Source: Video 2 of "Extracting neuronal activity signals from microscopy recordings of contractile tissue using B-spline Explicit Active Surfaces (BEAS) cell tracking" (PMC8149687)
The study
The authors develop software that outlines individual neurons and follows them from frame to frame in calcium recordings of the enteric nervous system, the neurons and glia lying between the muscle layers of the gut wall. Such tissue can contract, and neurons packed in ganglia can overlap in the image.

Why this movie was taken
It is an example of the one-layer method (one contour per cell, aimed at its outer border) on a real recording, reused from an earlier project. Greyscale is calcium indicator fluorescence, brighter when calcium rises; the paper describes GCaMP (GCaMP6f is mentioned), which is kept out of the nucleus. Coloured dotted outlines are the computed contours, drawn over the image; they are not stains, and no meaning is given for individual colours. Single panel, 119 frames; the printed clock runs from 1 to 60 s, about 0.5 s per frame. No scale bar. Species, gut region and any stimulus are not stated for this movie.

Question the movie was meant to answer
How do the contours behave relative to the neurons over the recording, as tissue position, focus and cell brightness may vary?

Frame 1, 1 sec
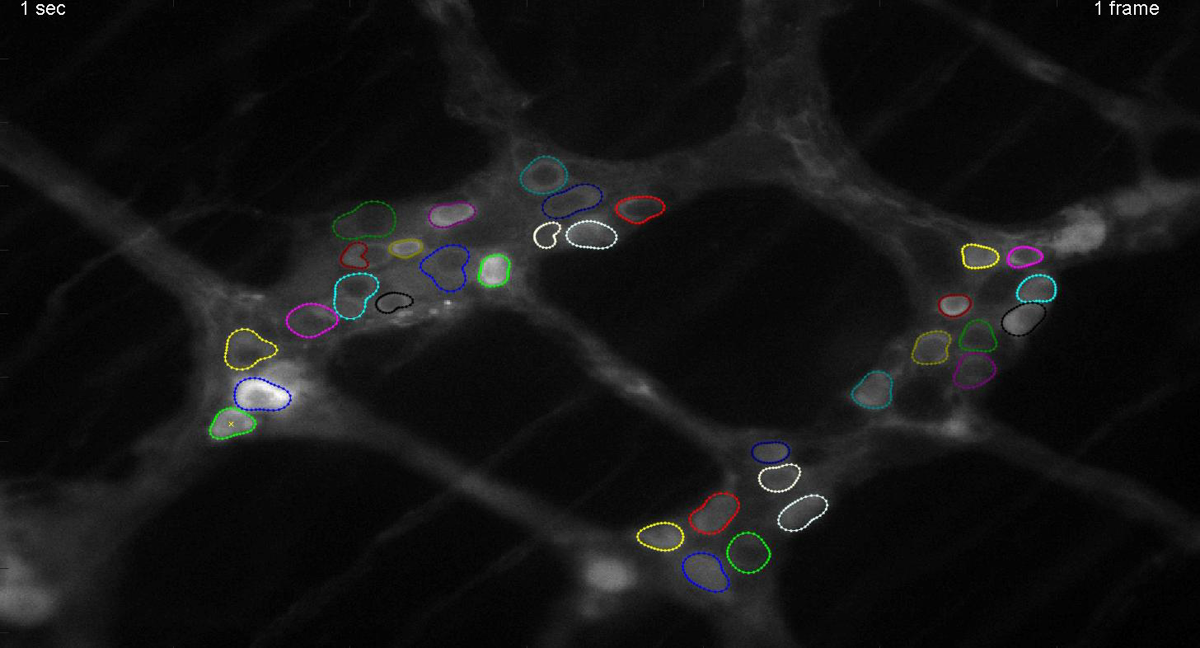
The network is a stretch of enteric nervous system, probably the myenteric plexus: neurons and glia are packed into ganglia, and nerve-fibre strands link these into a mesh around darker, fibre-poor gaps. Faint parallel lines crossing the gaps are probably finer nerve bundles running along the muscle. In enteric neurons generally, firing and synaptic input let calcium into the cell body, and GCaMP brightens within a fraction of a second and then dims over a second or more. These circuits drive the adjacent muscle, whose contraction can drag or tilt the ganglia, so the recording tests whether each contour stays with its neuron as position, focus and calcium change.

At this moment most outlined neurons are only slightly brighter than the surrounding neuropil, consistent with low resting calcium. Several show a dim centre inside a brighter rim, as expected when GCaMP is kept out of the nucleus. A few cells are much brighter, notably one beside the strand leaving the upper-left ganglion and one at that ganglion's lower end, but a single frame cannot separate activity from high indicator expression. Contours fit these bright cells closely, while several around dim cells are notched or lobed, probably because weak borders or overlapping neighbours misguide them. Some bright bodies have no contour.

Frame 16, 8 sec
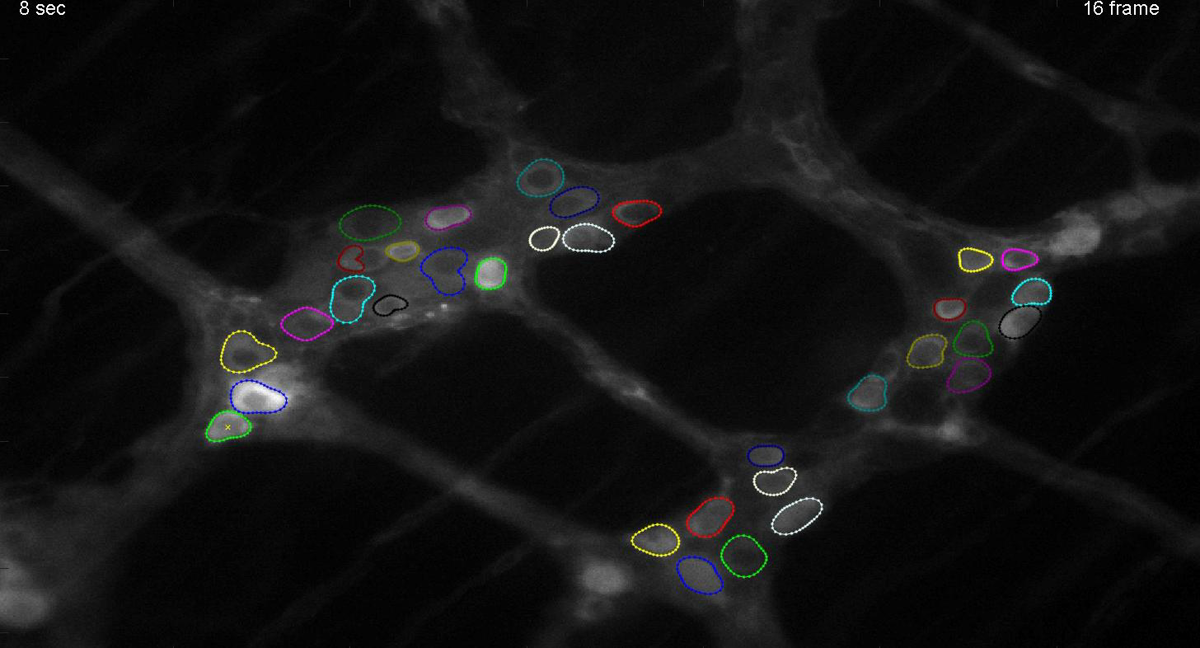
The plexus shows no clear wave of activity or local contraction over these seven seconds. All the ganglia and the strands between them creep together, a small fraction of a cell width, in the same direction, and the mesh keeps its shape. A contraction within the field should pull neighbouring ganglia by different amounts, so this is more likely slow drift of the preparation or a gentle pull from muscle outside the view.

The brightest neurons in and beside the upper-left ganglion stay about equally bright. That argues against a single brief calcium transient and favours high indicator expression or sustained raised calcium, though the movie cannot separate these.

The contours travel with their neurons. Some around dim cells also change shape: in the upper ganglion, a small notched outline rounds out early and a larger one later. The cells beneath do not visibly swell, so this is probably refitting to weak borders. Other outlines remain notched.

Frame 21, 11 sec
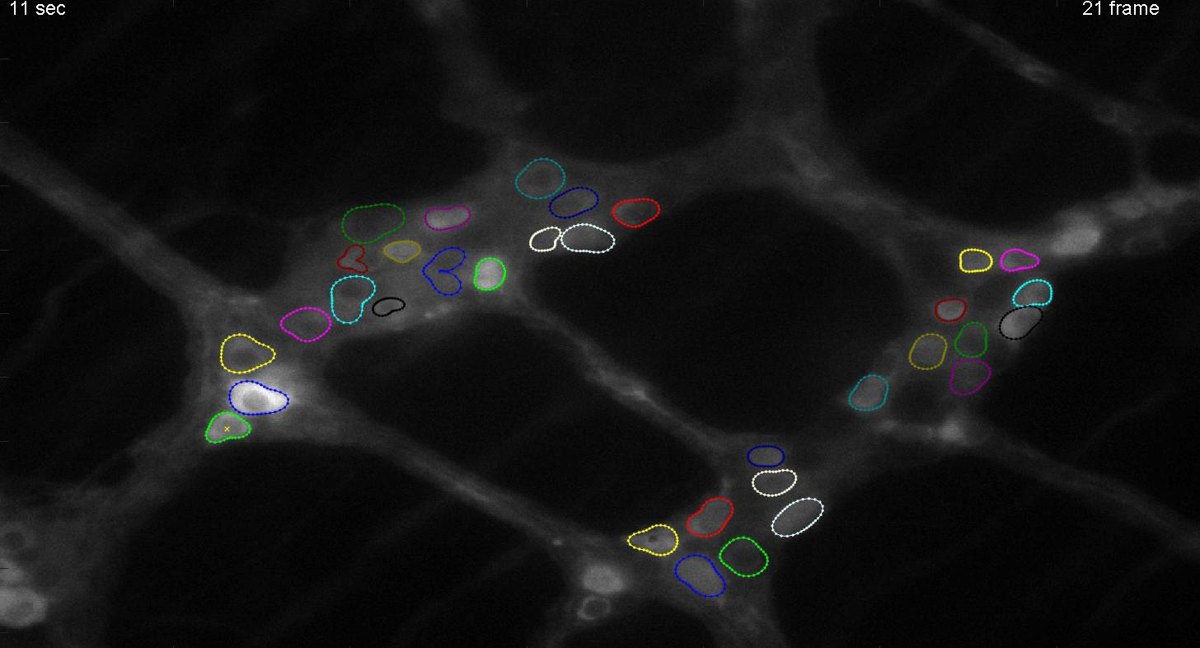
The plexus has shifted in depth relative to the focal plane. From about clock 10 sec, within a frame or two, fine fibres and cell rims in the upper ganglia and their strand blur. Meanwhile, neurons in the lower-left ganglion and an unoutlined cell beside the lower ganglion resolve into bright rings around dark nuclei, and the fibres of the strand running from the upper-left ganglion's lower tip to the lower ganglion sharpen. The ganglia therefore probably lie at different depths or on a tilted sheet. The ganglia barely move sideways, so muscle pushing the tissue up or down could explain this, but so could a change of microscope focus.

The newly visible rings are better explained by focus than by neurons firing, and the loss of contrast in the upper ganglion need not mean falling calcium.

Contours around the brightest neurons hold. One heart-shaped contour over a dim cell in the upper ganglion folds nearly in two as the blur arrives, and a small neighbour's notch deepens, probably because their weak borders have faded further. A notched contour in the lower ganglion instead smooths out.

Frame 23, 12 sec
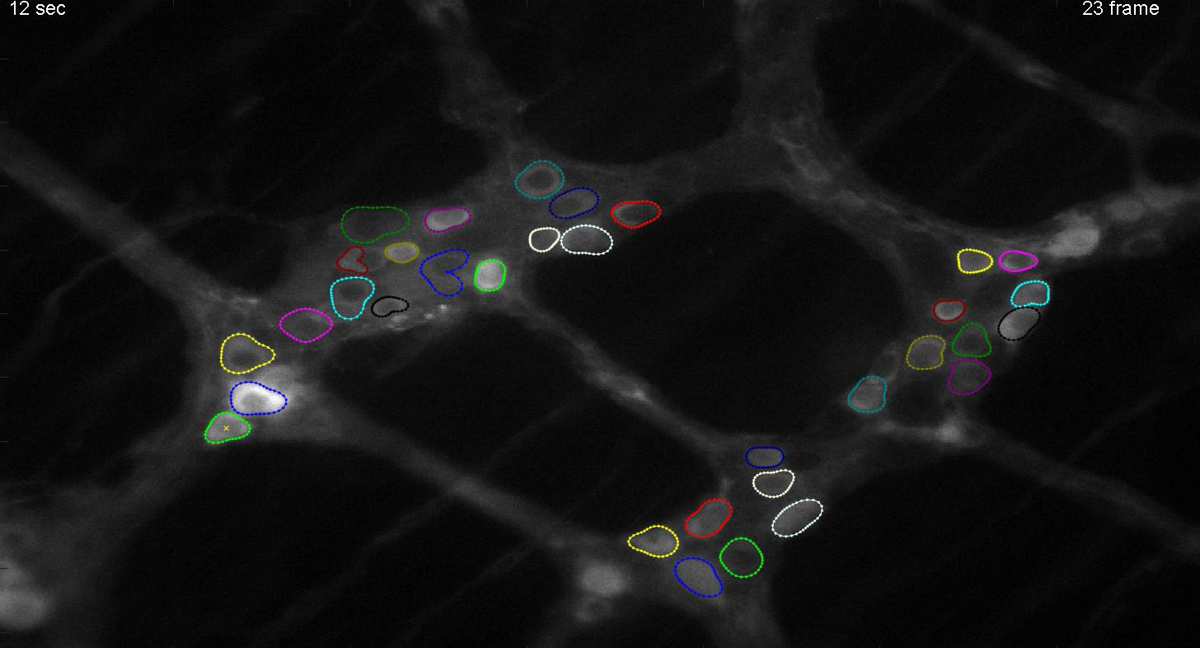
The plexus returns to nearly its earlier depth relative to the focal plane, so the shift that began near clock 10 sec was a transient of about 1.5 sec. Just before recovery, at about 11.5 sec, all the ganglia blur together; then, within about half a second, fine fibres, bright specks along the lower edge of the upper-left ganglion and several dark nuclei there sharpen, while the rings in the lower-left ganglion and beside the lower ganglion stay soft. Blur everywhere between two in-focus planes fits the tissue moving during the exposure on its way back. A brief muscle movement that lifted and released the sheet would fit, but so would the microscope focus being moved and restored. The ganglia hardly move sideways.

The brightness of the cells relative to the neuropil is unchanged once focus returns, so there is no clear calcium transient.

The contours recover unevenly. A small notched one in the upper ganglion rounds out, but the heart-shaped one stays deeply folded although focus has returned. If each fit starts from the previous one, as is likely, a distortion acquired during blur can persist.

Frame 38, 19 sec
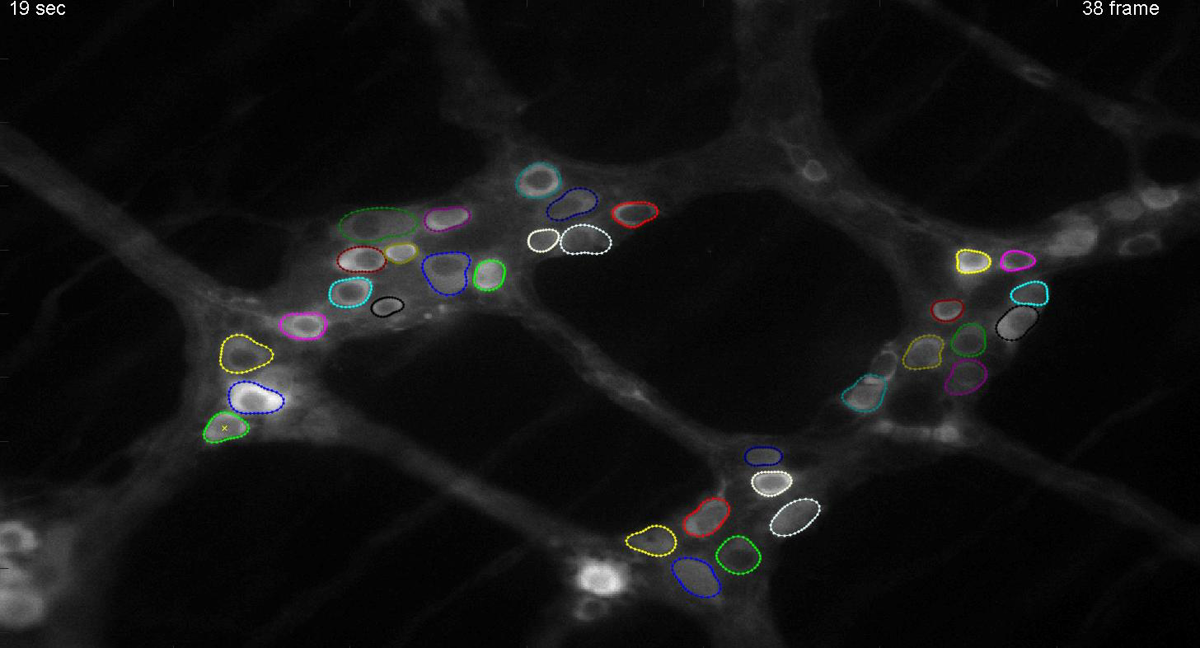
Neurons in all the ganglia raise their calcium in a near-simultaneous build-up, the first clear activity in this recording. The earliest cells leave baseline at about clock 13–14 sec, some three seconds after the depth shift, and by 19 sec about half of the cells that can be followed are at least a fifth brighter relative to the neuropil. The unoutlined cell beside the lower ganglion, a ring-shaped neuron in the lower-left ganglion, one neuron in the lower ganglion and one toward the lower end of the upper-left ganglion have roughly doubled. Most neurons in the upper-left ganglion rise to some degree, while a few cells stay flat or fade slightly. Bright specks in the upper ganglion stay sharp and the rises are large, so focus alone cannot explain this, although the lower ganglia also come into better focus and some of the newly visible rings there partly reflect depth.

A slow rise shared across separate ganglia points to common drive: repeated firing, slow synaptic excitation, or a stimulus reaching all the cells. Spontaneous and evoked activity cannot be separated. Dark nuclei inside brightened rims fit cytoplasmic GCaMP.

The heart-shaped contour largely unfolds by 14 sec, when its cell is only beginning to brighten, so its distortion was recoverable. Elsewhere, a notched contour expands into an oval as its neuron brightens, and another tightens: stronger borders probably guide the fit, so outline area here need not track cell size.

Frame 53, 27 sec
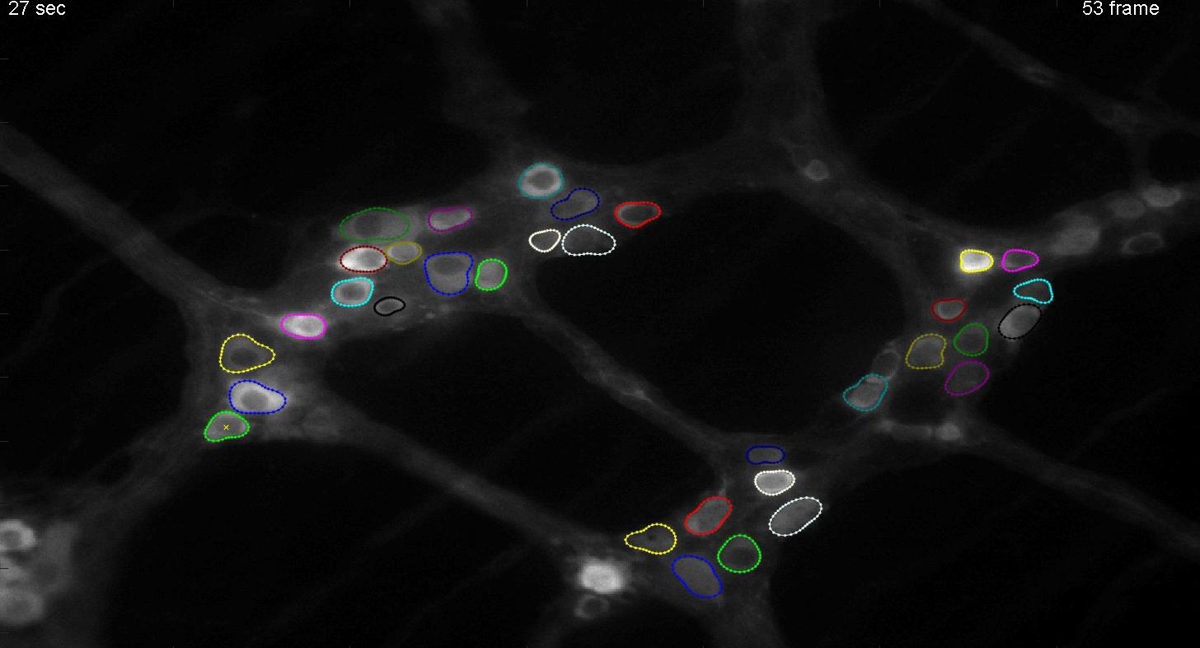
The network's calcium build-up continues and levels off by about clock 24 sec. The brightest neuron in the upper-left ganglion, the one toward that ganglion's lower end and one in the right ganglion reach three to four times their starting level relative to the neuropil, and the ring-shaped cell in the lower-left ganglion about three times. They stay there, which fits continued firing or slow synaptic excitation. The display is rescaled to its brightest cell, so the general darkening of neuropil and quiet cells after 21 sec is not falling calcium; the small neuron touching the brightest one, for example, keeps its raised level.

Relative to the neuropil, a few cells do fade: the early-bright cell beside the mid-field strand and the very bright one at the upper-left ganglion's lower tip lose only about a tenth, and one outlined neuron in the right ganglion is about a quarter below its starting level. Their calcium may be clearing, but a slow depth change could contribute. The tip cell's nucleus now stands out.

The slight downward-left creep ends and the mesh starts back at about 20–24 sec, after the calcium rise began. The contours stay with their neurons. The brightest neuron's outline briefly becomes pointed, excluding part of the cytoplasm, then rounds out by about 25 sec, while the fading right-ganglion neuron's outline narrows.

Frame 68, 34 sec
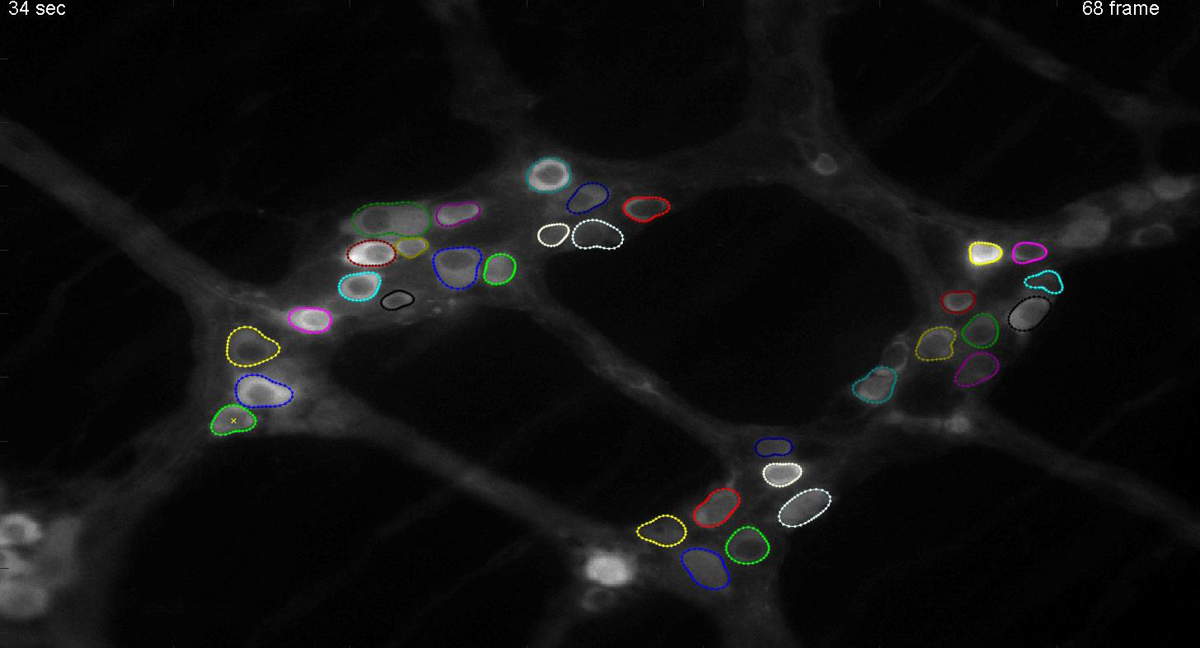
Active neurons in all the ganglia hold their calcium without a new network-wide burst: the brightest cells of the upper-left, right and lower ganglia stay within a few per cent of their level at 27 sec relative to the neuropil. More than ten seconds at this level fits continued firing or slow synaptic excitation better than one brief burst.

At the upper-left ganglion's upper edge, the outline that had enclosed mainly a dark-centred region lengthens between about 28 and 31 sec to take in a brighter area beside it. That area was already bright at 27 sec and hardly changes, so the contour moved rather than a new cell firing. The two parts may be overlapping neurons, in which case the outline now mixes two signals, or one large neuron with an off-centre nucleus.

The ganglia move back past their starting positions, by roughly a quarter of a cell width, but not equally: the right and lower ganglia travel about one and a half times as far as the lower-left one. The mesh lengthens along one axis and shortens across it by about half a per cent, so the sheet is being slightly deformed, by muscle tone or by a pull on the preparation, as well as carried along.

Contours follow this movement. The one around the faded right-ganglion neuron turns concave from about 28 sec and clearly notched by 34 sec, with little further change in the cell, suggesting refitting to a weak border.

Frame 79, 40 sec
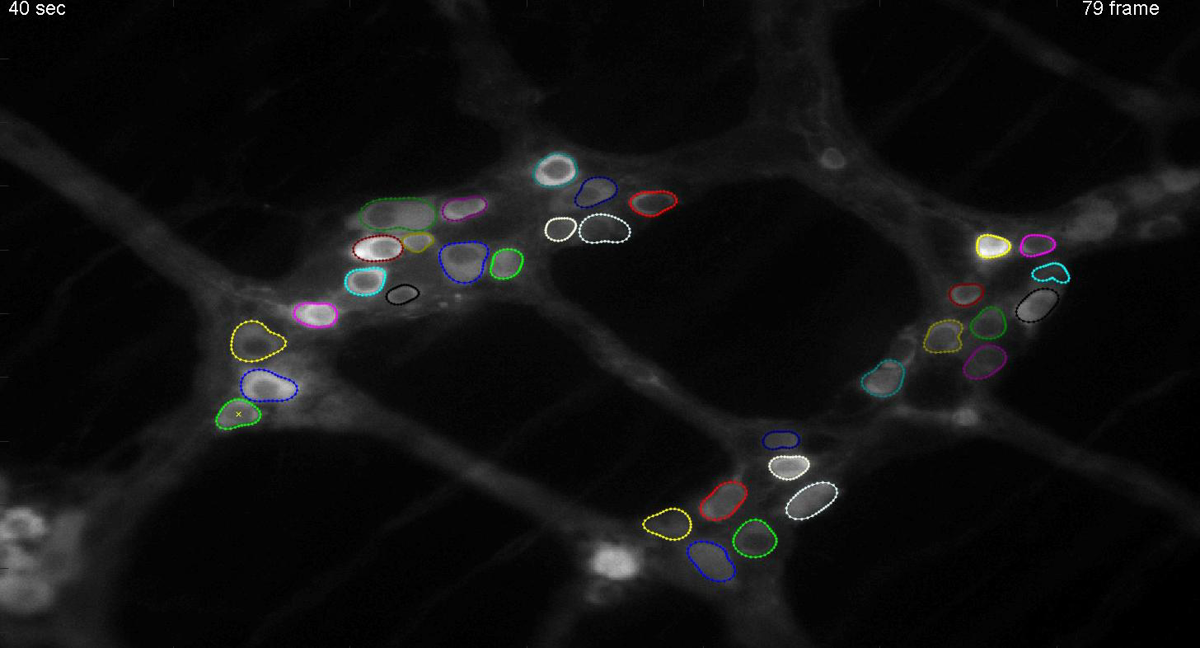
The ganglia show no new network-wide burst, and calcium stays raised in the neurons already active: the brightest cell of the upper-left ganglion and its neighbour toward the lower end, the brightest right-ganglion cell, and the active cells in and beside the lower ganglion. This is now a plateau of about fifteen seconds, fitting sustained drive rather than brief transients.

The plexus keeps creeping in one direction at a steady pace, but the right and lower ganglia again move farther than the lower-left one, and the mesh stretches along one axis and shortens across it by a further 0.4% or so. Slow, graded deformation of the sheet fits a change in muscle tone or a pull from the edge of the preparation; there is still no focal contraction. The tissue also seems to tilt or shift slightly in depth: late in the interval, unoutlined rings in the lower-left ganglion and beside the right ganglion blur, while nuclei in some upper-left neurons stand out more. That probably reflects focus, not falling calcium.

Contours travel with their neurons. The one at the right ganglion's lower end becomes rounder as the overlapping rim blurs, but the dim right-ganglion neuron's notch sharpens, so that misfit worsens despite smooth motion.

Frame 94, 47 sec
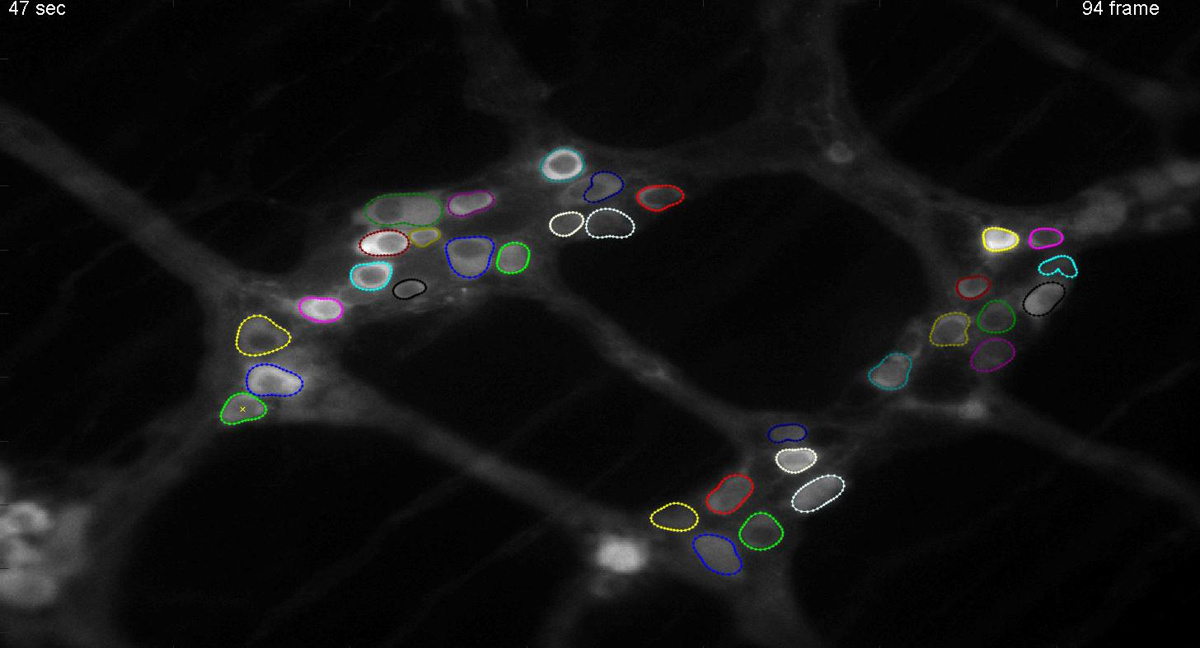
The active enteric neurons hold their raised calcium without any clear new transient. Relative to the neuropil, the brightest cells of the upper-left, right and lower ganglia sag by less than a tenth while several moderately active ones stay level. Sustained drive still fits, with slow calcium clearance, bleaching or refocusing as possible causes of the sag.

The plexus drifts on gradually in one direction, by about a fifth of a cell width. The mesh again lengthens slightly along one axis and shortens across it, by about 0.4%, so the sheet is still slowly deforming rather than only sliding, but no ganglion contracts or jerks on its own.

The contours ride along with this motion, yet some change shape independently. The dim right-ganglion neuron's outline fluctuates and ends in a deeper V. An outline in the upper ganglion becomes notched and now leaves outside part of the cell area it first enclosed, and the one at the right ganglion's lower end also becomes notched. A pointed outline in the lower ganglion instead becomes oval. The cells beneath show no matching deformation, so weak or overlapping borders are probably the cause: contours can follow a neuron's position while misjudging its edge.

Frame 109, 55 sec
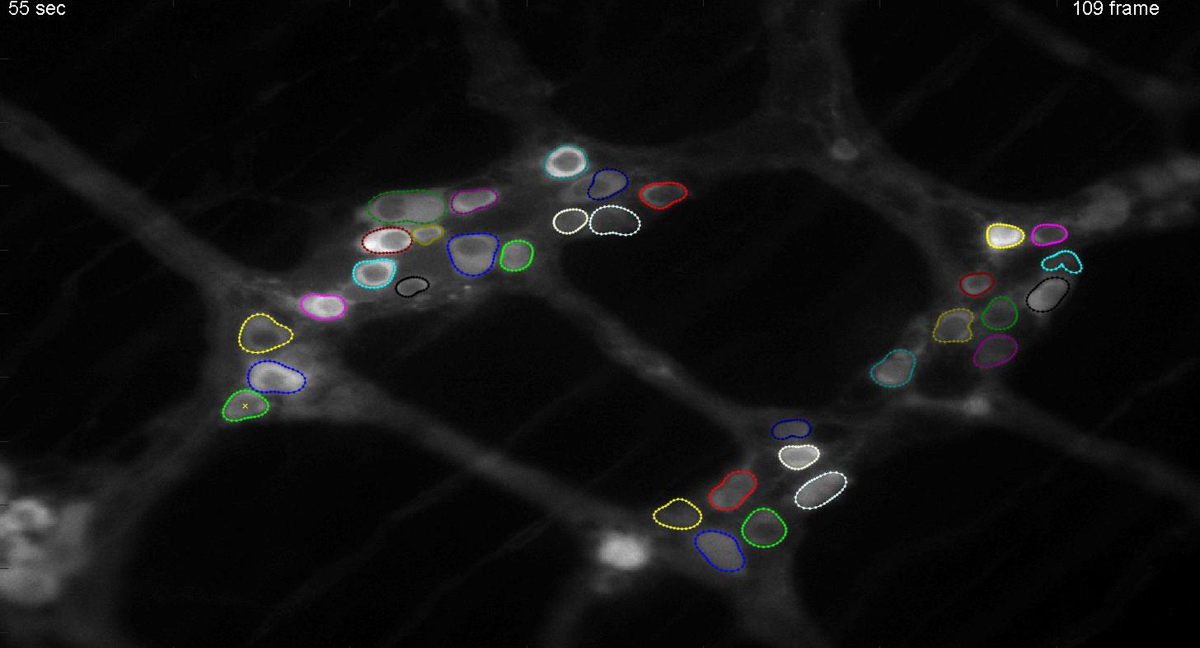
The enteric neurons add no clear calcium transient over these eight seconds. The active cells of the upper-left, right, lower and lower-left ganglia stay bright, three to four times their starting level in the strongest upper-left neurons, while most dim neighbours stay dim. Such steady plateaus in cells seen to brighten earlier fit sustained drive; their cause cannot be read from calcium alone.

The drift slows, carrying the ganglia about a tenth of a cell width. It remains uneven across the field, with about 0.3% more stretch along one axis and shortening across it, so the slow deformation of the sheet is fading but not over.

Contours follow this motion, but their shapes still vary over weak borders. The dim right-ganglion neuron's V-shaped outline becomes shallower near clock 50 sec, then deepens again, although the cell shows no matching movement or brightening. The outline at that ganglion's lower end loses its notch, while one at the top of the lower ganglion becomes more indented. With calcium nearly steady and the tissue moving little, these changes probably come from the fit itself, and could add false fluctuations to signals averaged inside the outlines.

